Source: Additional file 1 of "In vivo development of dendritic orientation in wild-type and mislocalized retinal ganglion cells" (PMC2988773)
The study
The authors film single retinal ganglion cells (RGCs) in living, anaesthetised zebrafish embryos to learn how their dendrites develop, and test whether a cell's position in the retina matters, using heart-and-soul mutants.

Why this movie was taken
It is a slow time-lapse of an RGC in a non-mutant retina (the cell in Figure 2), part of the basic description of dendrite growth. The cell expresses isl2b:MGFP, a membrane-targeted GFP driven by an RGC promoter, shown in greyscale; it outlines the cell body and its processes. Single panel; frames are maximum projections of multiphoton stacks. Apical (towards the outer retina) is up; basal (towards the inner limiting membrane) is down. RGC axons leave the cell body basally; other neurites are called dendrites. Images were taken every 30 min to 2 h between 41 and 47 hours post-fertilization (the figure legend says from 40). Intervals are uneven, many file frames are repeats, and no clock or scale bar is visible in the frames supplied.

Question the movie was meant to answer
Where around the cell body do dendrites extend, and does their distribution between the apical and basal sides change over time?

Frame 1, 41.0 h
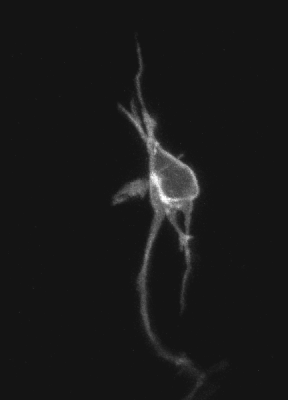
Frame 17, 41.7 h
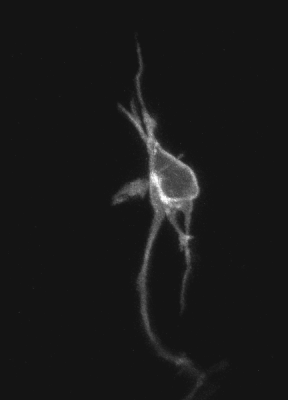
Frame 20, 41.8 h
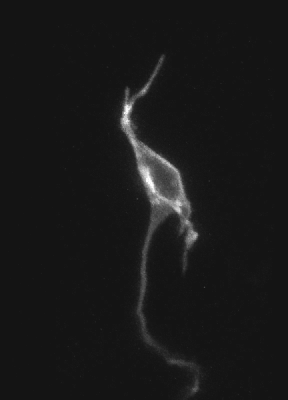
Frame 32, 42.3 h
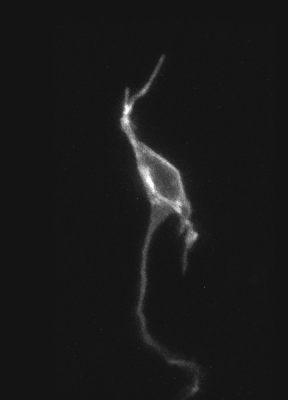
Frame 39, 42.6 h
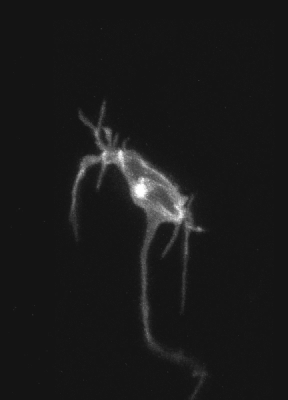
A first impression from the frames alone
A basal dendrite shortens, then reappears along nearly the same line to nearly the same endpoint. Seen: at 41.0 h a thin basal dendrite ends well below the soma. At 41.8 h the neurites in this place reach much less far. At 42.6 h a dendrite again ends at almost the same depth and the same distance from the axon, and straight processes near this lane recur at 44.2 and 45.1 h. Most other thin neurites seem to be replaced at new sites. Inference: the lane may be set from outside by a neighbouring cell surface, a radial process or matrix, or a trace left by the first dendrite may guide the second. If so, basal outgrowth is not random exploration. It may also be one dendrite whose tip was missed at 41.8 h.

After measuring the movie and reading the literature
A basal dendrite shortens, then lengthens again
In one cell, a thin process below a young retinal nerve cell shortened by roughly 40% and an hour later again reached almost the same point along the same line, but the next image shows it leaving that line, so ordinary back-and-forth growth is a likelier reason than a fixed track.

Two tests this claim needs cannot be run: there is no 3D stack or image between the hourly ones to show whether this is one dendrite, and no neighbouring cell, glia or matrix is labelled to show an outside guide. What follows concerns one dendrite in one cell.

A young zebrafish retinal ganglion cell puts out thin processes on all sides before its dendrites settle apically. The movie holds eight different images, each repeated; Figure 2A dates them 0, 1, 2, 2.5, 3, 3.5, 4 and 6.5 h. The finding rests on the first three.

Seen: the tip lies near y=314, then 275, then 313, and the outer parts of the first and third processes run within a pixel of each other, also after aligning the axon. At 1 h the outer lane holds no signal above its flanks. So the shortening and the matched return are real in projection.

Two parts need correcting. The process never disappears: at 1 h a shaft stands within 2 px of the line used at 2 h. And the line is not kept: half an hour later the process bends about 17-19 px away, and processes at 3 and 3.5 h lie about 8-21 px off, depending on alignment. None of three later images keeps it.

Is the return more than chance? It is the only one in 21 triples from two cells. Its p is about 0.02 before correction, and 0.07 when small misalignment is allowed. The second cell's test is weak because its soma moves.

Evidence against my reading: the soma moved 19 px sideways while the tip returned to the same place relative to the axon, as a guide fixed in the tissue would predict. Aligning on the soma would instead abolish the match. Also, most tips live only minutes, so one dendrite lasting two hours would be unusual.

Known behaviour still suffices. Basal dendrites grow and shrink at roughly 1.5 µm per minute, so 5 µm takes minutes, and Figure 3B shows a dendrite falling from about 7 to 2 µm and recovering. Straight growth from the 1 h shaft lands within about 3 px of the later tip. Cortical tips switch between growth and retraction, and fly branches cycle through both.

Inferred, about 70%: an exploratory dendrite, or a sprout from its stump, grew straight out again and its endpoint matched by coincidence. A brief local guide stays possible at under 10%. Filming every minute in three dimensions with neighbours labelled would decide.

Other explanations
1. Chance resemblance of unrelated short-lived processes from the same soma corner, about 15%. For: lifetimes of minutes; p = 0.015-0.025 is the best of 21 triples (about 27% chance that one reaches 0.015) and becomes 0.07 with ±6 px alignment freedom. Against: images 2 and 3 have the highest neurite overlap in either movie (0.36 v null 0.12).
2. External lane or trace, about 10%. For: distal match within 1 px, in the axon's frame although the soma moved 19 px. Against: 0 of 3 later images keep the line; no repeat in 16 triples of a second cell. Though registration brings the 3 h process to about 8 px, it is not on the line. Not testable directly: no labels.
3. Distal tip outside the stack or tilted at 1 h, about 5%. For: projections only; the axon is somewhat dimmer at 1 h than at 0 or 2 h in its middle part (49.6 v 58.9 and 55.5). Against: such small dimming cannot hide the outer part; the remaining shaft is as bright as at 2 h and fades over 5-10 px like other tips.
4. Repeated frame or registration artefact: rejected. Every transition changes the whole image by 3.8-9.5 grey levels, and soma and other neurites differ.

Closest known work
PMC2988773 (opened): nearest. Same cell and images; exploratory basal dendrites extend and retract, and Fig. 3B shows re-extension after shortening. Left as new: only that one dendrite regained nearly the same line and endpoint once, which is not above chance after correction.
PMC10630926 (opened, passages): neonatal cortical dendrite tips imaged hourly switch between elongation and retraction; no same-line claim in the passages read.
PMC7837678 (opened, passages): fly sensory neuron branches undergo repeated cycles of extension and retraction, and retraction fits a stochastic model; no path reuse in the passages read.
PMC3087191 (opened, passages): laminin contact orients RGC axon emergence in zebrafish; an external basal cue for axons, not dendrites.
Six searches found no report of a dendrite reusing its path.

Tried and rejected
Repeated-frame check. Axon and whole-frame registration: whole-frame alignment is driven by the soma and would shift image 3 by (-23, 4) px, destroying the match; I used the lower field because the axon stays put, which is a choice. Lane intensity against shifted lanes. Return test (skeleton pixels in image t, absent by more than 4 px in t+1, within 2 px in t+2, 200 shifted controls): finds this dendrite (34 px, box y 279-313, x 180-186), no other. With ±6 px shifts its p is 0.07, and movie 2 gives hits of 22 px (p 0.03, on a dim neighbour cell's apical process) and 36 px (p 0.13; a basal process left of the axon, seen as a vertical line, not a convincing repeat); both were within the null maxima (22, 39). Soma-relative tip positions and axon brightness.

